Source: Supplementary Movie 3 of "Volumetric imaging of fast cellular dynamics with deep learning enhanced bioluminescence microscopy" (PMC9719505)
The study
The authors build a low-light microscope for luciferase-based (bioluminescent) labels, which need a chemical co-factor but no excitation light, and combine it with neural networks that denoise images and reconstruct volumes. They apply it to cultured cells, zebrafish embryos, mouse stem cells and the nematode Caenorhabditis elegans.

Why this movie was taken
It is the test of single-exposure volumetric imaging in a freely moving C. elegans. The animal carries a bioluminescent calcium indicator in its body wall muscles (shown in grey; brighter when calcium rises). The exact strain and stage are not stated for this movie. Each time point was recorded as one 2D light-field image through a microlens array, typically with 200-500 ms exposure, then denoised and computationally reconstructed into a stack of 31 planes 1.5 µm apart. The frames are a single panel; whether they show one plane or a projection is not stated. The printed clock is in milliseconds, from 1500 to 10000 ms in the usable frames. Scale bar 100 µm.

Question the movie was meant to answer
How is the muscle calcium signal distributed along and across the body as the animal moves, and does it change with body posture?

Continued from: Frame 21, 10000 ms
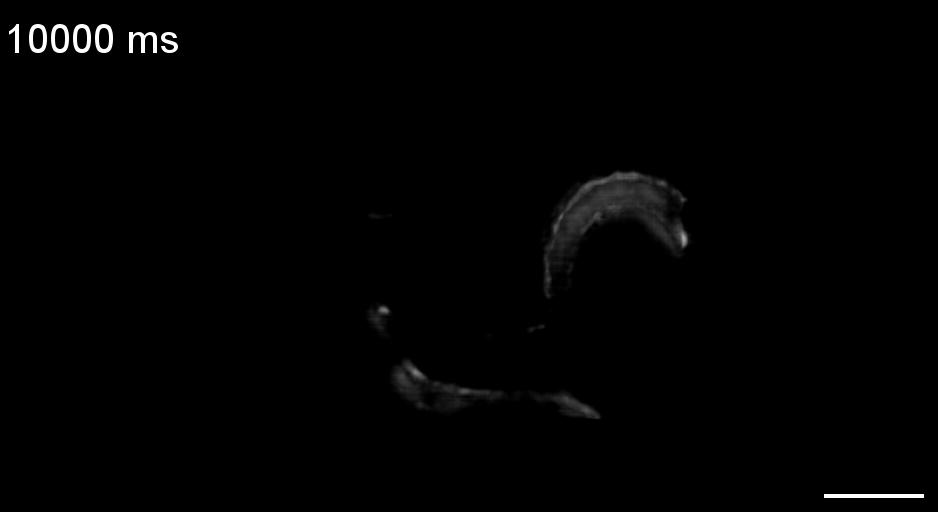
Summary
*C. elegans* bends by shortening longitudinal muscle on one side while the opposite side relaxes. Calcium entry drives that shortening, and the luciferase reporter brightens as calcium rises.

At 1500 ms the worm held an S, with the stronger strip inside both bends. By 2500 ms the match had weakened in the lower bend, and the outer strip led in the shallow front curve. By 3500 ms the worm was crawling, probably forward, and at 4000 ms the concave strip dominated the front curve. At 4500 ms signal moved to the midline, probably through a partial roll, and dorsal and ventral sides became hard to compare. The worm then straightened, was nearly straight at 6000 ms, and began bending again from 6500 ms.

Two strips reappeared at 7500 ms. A rear bend formed by 8000 ms and tightened at 8500 ms, with its inner strip brightest, while the worm probably backed up. By 9000 ms that strip had dimmed about fourfold although the bend remained, and it was still dim at 10000 ms, when movement had nearly stopped.

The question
The movie answers this partly. Across the body, signal is often stronger in the concave strip, commonly by about two to one, and can change sides where curvature reverses; 1500, 7500, 8000 and 8500 ms show this best, and 4000 ms shows it in the front curve. Along the body, signal is uneven, and its peak shifts within a second.

Posture alone does not predict it. The outer strip led in the front curve at 2500–3500 ms and in the front arch at 8000 ms, and a deep bend was dim inside at 9000–10000 ms. From 4500 to 6500 ms one flank stayed nearly twice as bright as the other while the front went from bent one way, through straight, to bent the other way. Rolling, focus, reconstruction, display clipping and compression of reporter in shortened muscle prevent equating brightness with calcium, although in a fluorescence study calcium-insensitive proteins changed little with bending [PMC4277086]. Uneven co-factor supply could change overall light, but would not readily favour one side of a bend. One panel also cannot show distribution through depth.

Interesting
First, the rear bend outlasted its inner signal from 9000 to 10000 ms. Confidence that calcium really fell is low: in other work, worms whose muscle is inhibited straighten elastically [PMC8560089], and worms frozen in a posture kept muscle calcium steady [PMC6736843], so hidden active muscle or outside resistance must be excluded. A calcium-insensitive luciferase for ratio imaging, plus relaxing muscle optogenetically during a held bend, would test this.

Second, muscle on the outside of the lower bend was bright at 2500 ms and seemed to reach the inside of the upper bend by 3500 ms. Calcium may rise before shortening, as other work suggests [PMC4277086]. But the muscle from the inside of the lower bend also stayed bright on the outside of the upper bend, which looks like a lag. Confidence is low, since cell identity was not followed. Tracking nuclear-marked muscle cells and measuring the lag between calcium and curvature would test it.

Third, broad midline patches persisted at 5500 ms, shifted through 6500 ms and became even by 7000 ms while forward progress stalled. They could reflect uneven muscle activation during a pause, but confidence is very low. Repeating with a calcium-insensitive reporter would reveal reconstruction patches, and simultaneous motor-neuron imaging could test for a neural cause.

